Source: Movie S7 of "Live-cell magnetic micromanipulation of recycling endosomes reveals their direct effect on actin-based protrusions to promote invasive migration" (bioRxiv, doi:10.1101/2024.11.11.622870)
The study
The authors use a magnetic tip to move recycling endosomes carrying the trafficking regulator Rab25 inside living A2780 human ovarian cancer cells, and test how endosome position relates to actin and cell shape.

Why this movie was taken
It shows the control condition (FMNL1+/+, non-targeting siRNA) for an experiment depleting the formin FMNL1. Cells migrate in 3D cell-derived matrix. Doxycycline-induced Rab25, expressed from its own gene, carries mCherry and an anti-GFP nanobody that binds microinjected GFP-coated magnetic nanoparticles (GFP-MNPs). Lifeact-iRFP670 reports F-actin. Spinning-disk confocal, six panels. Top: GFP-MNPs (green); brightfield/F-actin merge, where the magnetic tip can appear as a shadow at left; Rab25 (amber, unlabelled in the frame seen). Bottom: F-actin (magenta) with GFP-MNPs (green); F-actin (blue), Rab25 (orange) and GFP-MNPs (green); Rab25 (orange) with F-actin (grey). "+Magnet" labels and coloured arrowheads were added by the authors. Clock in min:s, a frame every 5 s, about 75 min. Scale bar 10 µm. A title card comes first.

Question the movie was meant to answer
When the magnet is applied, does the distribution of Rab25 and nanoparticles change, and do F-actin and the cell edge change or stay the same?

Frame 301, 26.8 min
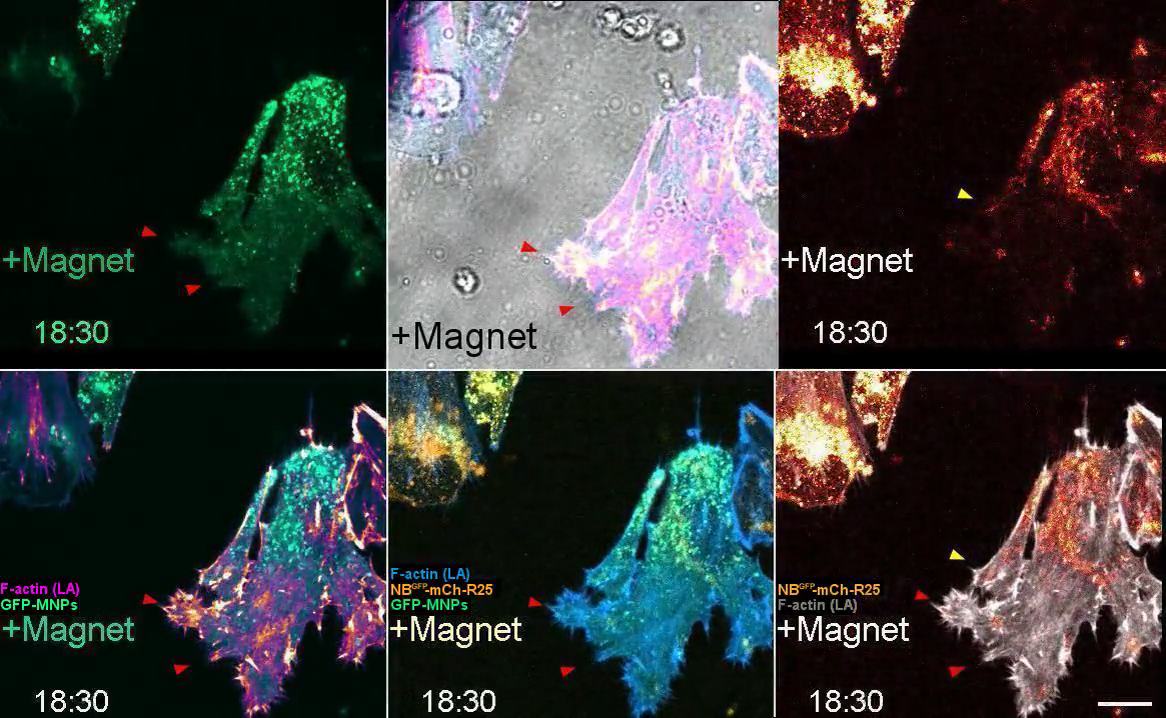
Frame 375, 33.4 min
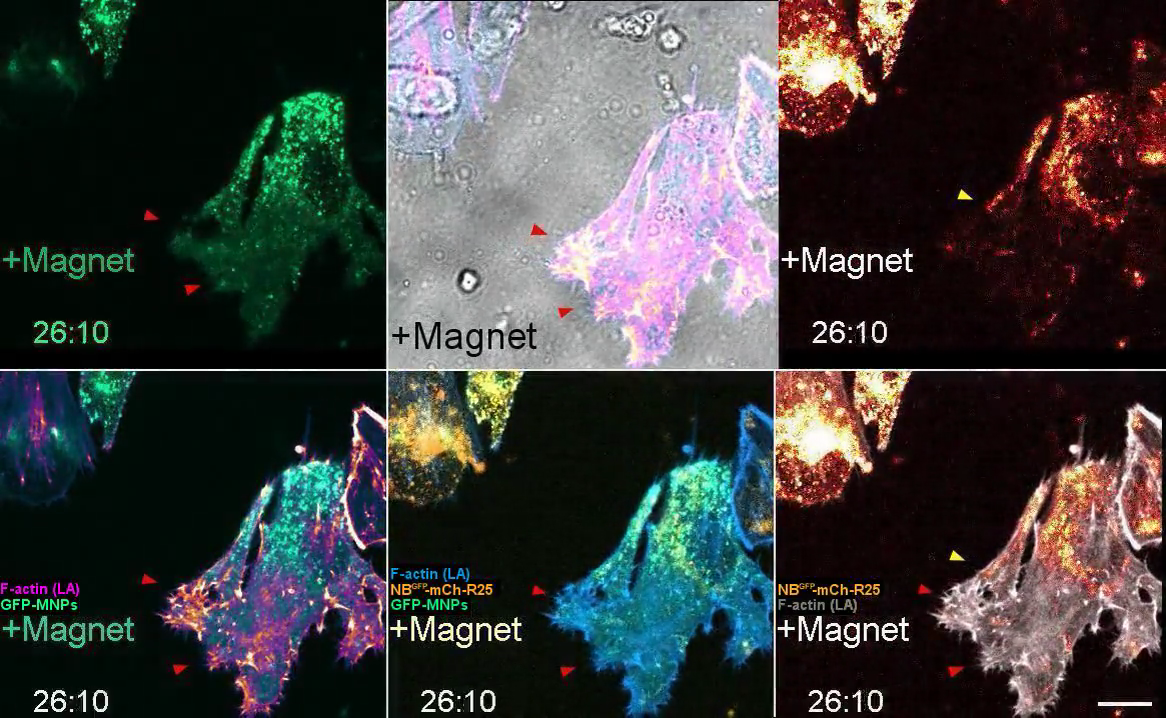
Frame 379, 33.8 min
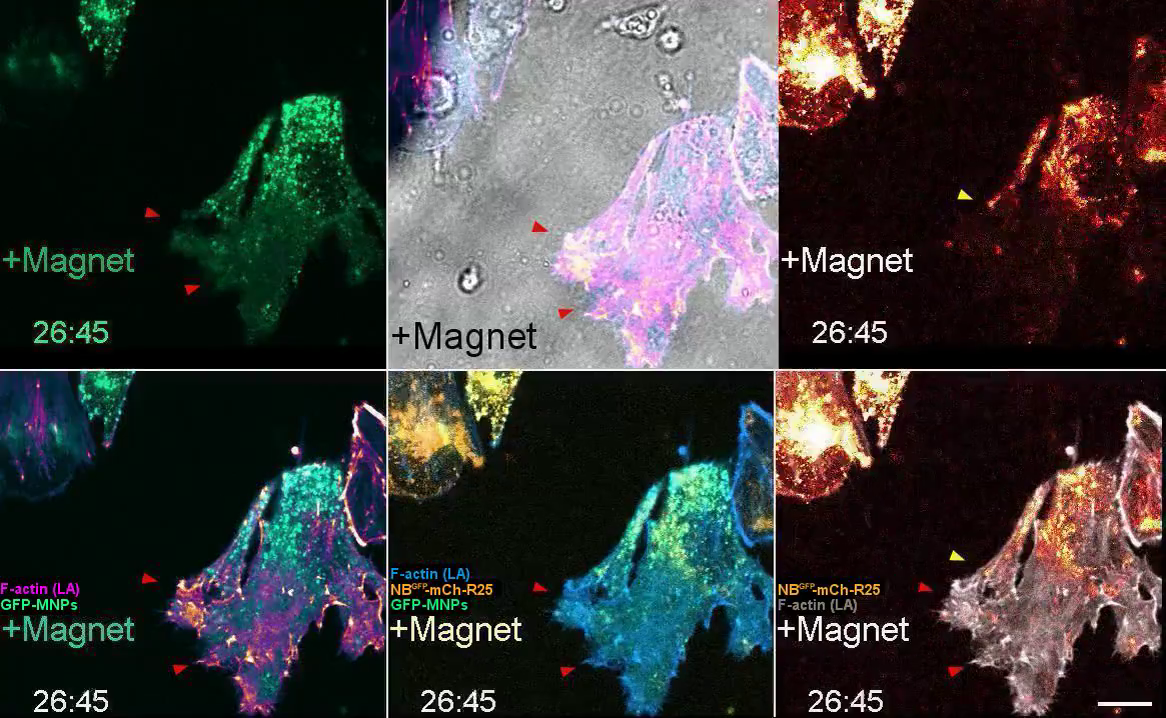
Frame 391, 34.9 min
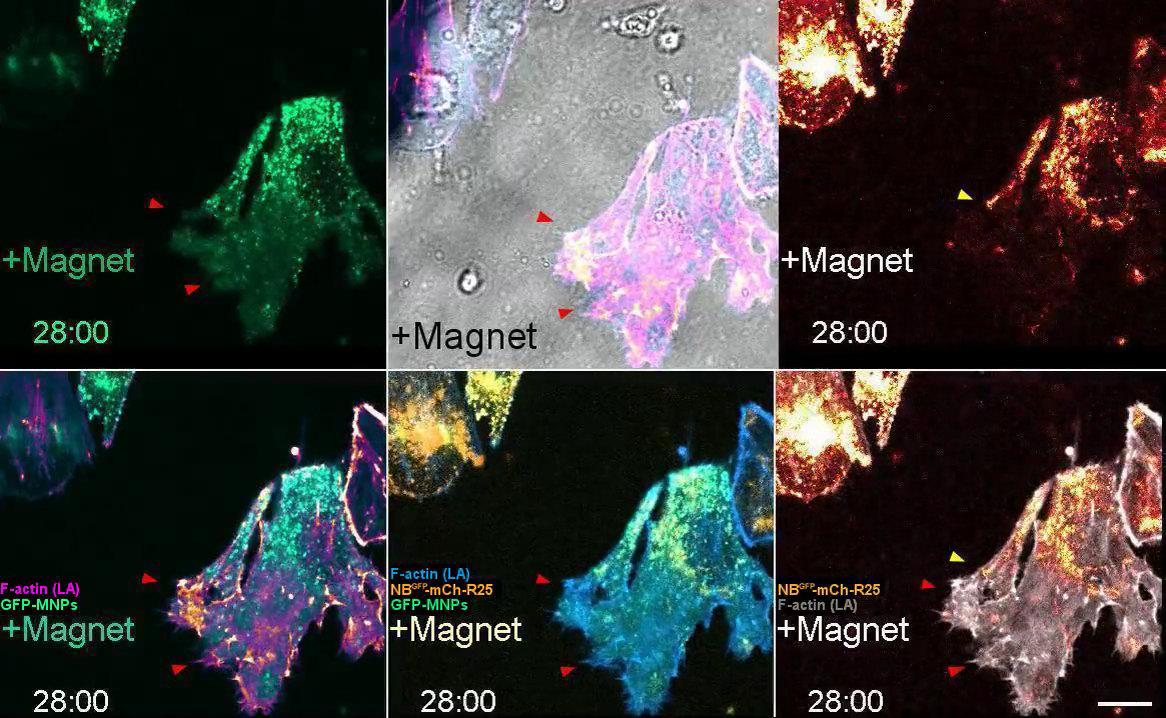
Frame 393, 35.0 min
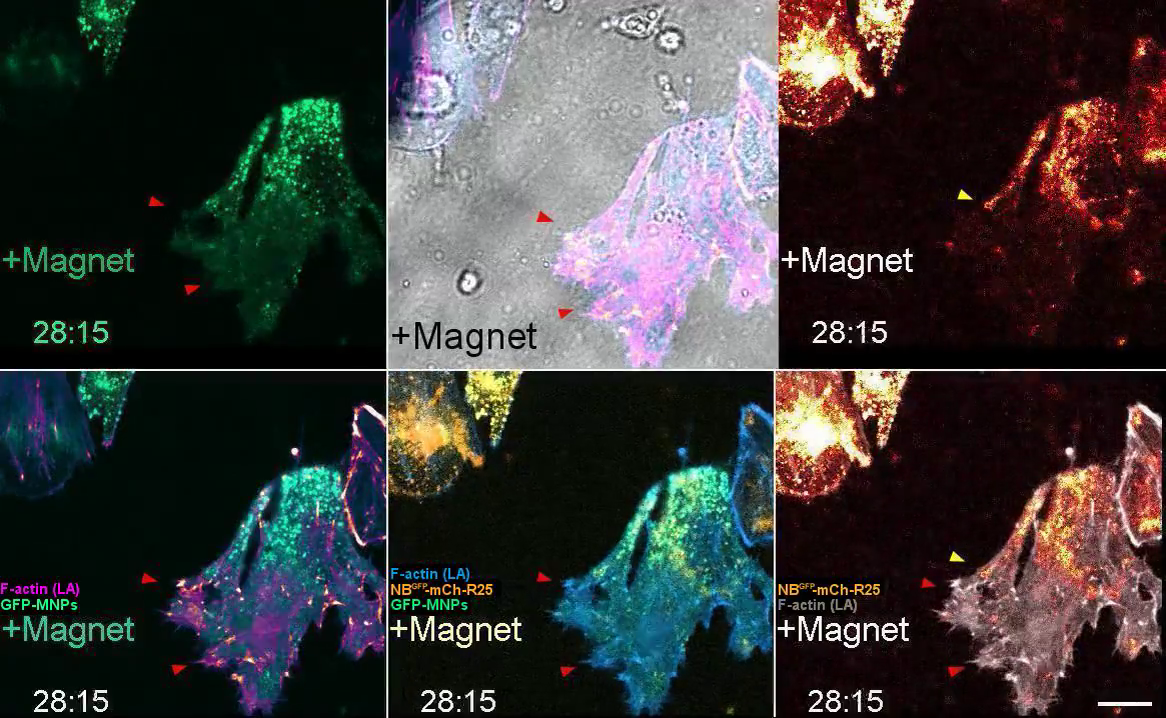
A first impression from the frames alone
The cell body retracts away from a flank strand that stays extended, opens a slit beside it and keeps a Rab25 streak inside. Seen: the rear of the body draws in over tens of minutes, while a thin flank strand keeps its length, joins the trailing fibre at its rear end and is separated from the body by a slit that lengthens and seems to widen late. Rab25 and GFP-MNPs fill the strand throughout. Known: adhesion-anchored strands can carry tension and contain microtubules. Inference: the strand is a tension-bearing remnant that traps or guides recycling endosomes, so part of the gap-sided Rab25 layout could come from the body retracting away from it rather than from magnetic pull.

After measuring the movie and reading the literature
Shrinking side strand carries its endosomes forward
In one cancer cell that pulls in its rear, a thin side strand comes free at its back end and shortens, and the tagged endosomes inside it move forward together with it; whether retraction or the magnet drives that movement was not tested.

What drives the endosomes was not tested: this movie has no cell without particles, no magnet removal during retraction and no non-magnetic tracer. What can be measured is one cell with one strand.

The cell does draw in its rear beside a thin flank strand, but the strand shortens first. The rear edge moves forward 83 px, about 15 um, by 64 min and then stops; a neighbour moves less than 1 px. Dark slits already flank the strand before the magnet label. Between about 16 and 18 min the strand's rear end separates from the body. It shortens from 143 to 97 px, about 26 to 18 um, towards a fixed tip, nearly all before 33 min, and then holds its length. The slit does not lengthen, and widens late only at its front end. The trailing fibre joins the strand only late.

Rab25 and nanoparticles stay in the strand and their tracks converge on its tip. At 16-26 min Rab25 moves 2.17 px/min at the strand rear and about zero at the front, with the body rear at 1.98. Strand speed follows body-rear speed (rho 0.86; 0.79 after 18 min) and falls with visible tip shadow (-0.62 after 18 min). The simplest reading is that retraction carries the endosomes, which supports the first reader's view that part of the gap-sided layout comes from the body retracting. I put that at 0.6 as the main cause.

Several results count against it. The strand's share of Rab25 (rho 0.74) and the nanoparticle share at its tip (0.63) rise with shadow, although both also rise with time and cross a display jump. F-actin and neighbouring body contents move more slowly than Rab25 at the strand rear, leaving room for added pull or internal flow. Shadow is not force, the magnet label stays on, and everything slows with time. Selective trapping is not supported, because the strand's Rab25 share does not rise during retraction. Tension, adhesion and microtubules are untested. The pre-magnet frames appear to be at another plane.

The flank strand appears in 0 of 5 other movies. In 1 of 5, S6, a shortening tail gathers Rab25 at its end away from the magnet, in a different condition.

Fig. 5D shows strand and rear loss without comment; the legend credits the tip. The nearest opened paper describes A2780 rear retraction in this matrix, with long cables rare. What remains new is a measured possible confound in one cell, an ordinary event with a modest warning.

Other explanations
A) Magnetic pull along the strand. For: the authors' claim; strand faces the magnet; endosomes outpace F-actin; strand Rab25 and MNP shares correlate with shadow. Against: speed follows retraction, and is least with the tip closest; Rab25 already reaches near the strand front in the first usable magnet frames (179). About 0.25 as main cause of the slow movement. A contribution before 6 min or across the 175-177 jump cannot be judged.
B) Microtubule- or motor-guided transport. For: Rab25 moves faster than F-actin. Against: tracks are slow, parallel and converging, without fast runs. About 0.1. No microtubule label.
C) Tension-bearing remnant that traps Rab25 (first reader). Retention is seen; selective trapping is not: the strand's Rab25 share goes from 0.234 (frame 179) to 0.18-0.19 (291-525), then 0.20-0.22 after the 543 display jump. Tension untested; the fibre at its rear end is compatible with it. Rab25 stays in the strand at 67-75 min when the tip shadow is smaller, but the magnet was not fully removed, so the first reader's refuting test was not met.
D) Fold or change of plane. The gap is dark in GFP and F-actin over most of its length, but F-actin crosses it near row 150. Fig. 5D is labelled a projection and still shows the gap. About 0.1.
E) Drift or splice: excluded for the retraction by the stationary neighbour.

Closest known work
Nearest opened: PMC6863396 (keywords), A2780 rear retraction in cell-derived matrix with a rounded rear, few small retraction fibres, and long cables rarely observed. Same cell, matrix and retraction; differs in its caveolae focus and has no Rab25-filled flank strand. Left as new: a measured shortening strand carrying Rab25 in one cell. PMC12227070 (published version of the source, keywords): same experiment, no account of the strand found. PMC3507630 (keywords): Rab25 sorts active a5b1 integrin returned to the rear, CLIC3 needed for body translocation; concerns cargo traffic. Search abstracts only: PMC5688094 and PMC10866705, advection of vesicles or cytoplasm with actin in oocytes; PMC7463699, rear stabilisation in fibroblasts.

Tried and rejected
Strand keeps its length: rejected before 33 min by kymograph. Slit formed by the retraction: rejected, present beforehand. Late overall slit widening: rejected except at the front end. Selective trapping: strand Rab25 share does not rise during retraction. Rab25-based rear edge was unstable (jumps to 30-47 px late), so the GFP edge was used. Brightfield debris failed as drift reference because of the tip shadow. Right-neighbour tracking was noisy and not used; the left-neighbour patches read up to about 0.7 px/min against an expected zero, so single-patch speeds below about 0.5 px/min are near the noise. Brightness across 175/177, 377 and 543 not compared. In S6 the corridor clipped the tail end before about frame 275, so the 0.34 starting value is less certain and only the later shortening (120 to 101 px) is trusted; at frames 275-350 the Rab25 end share goes 0.44 to 0.51.

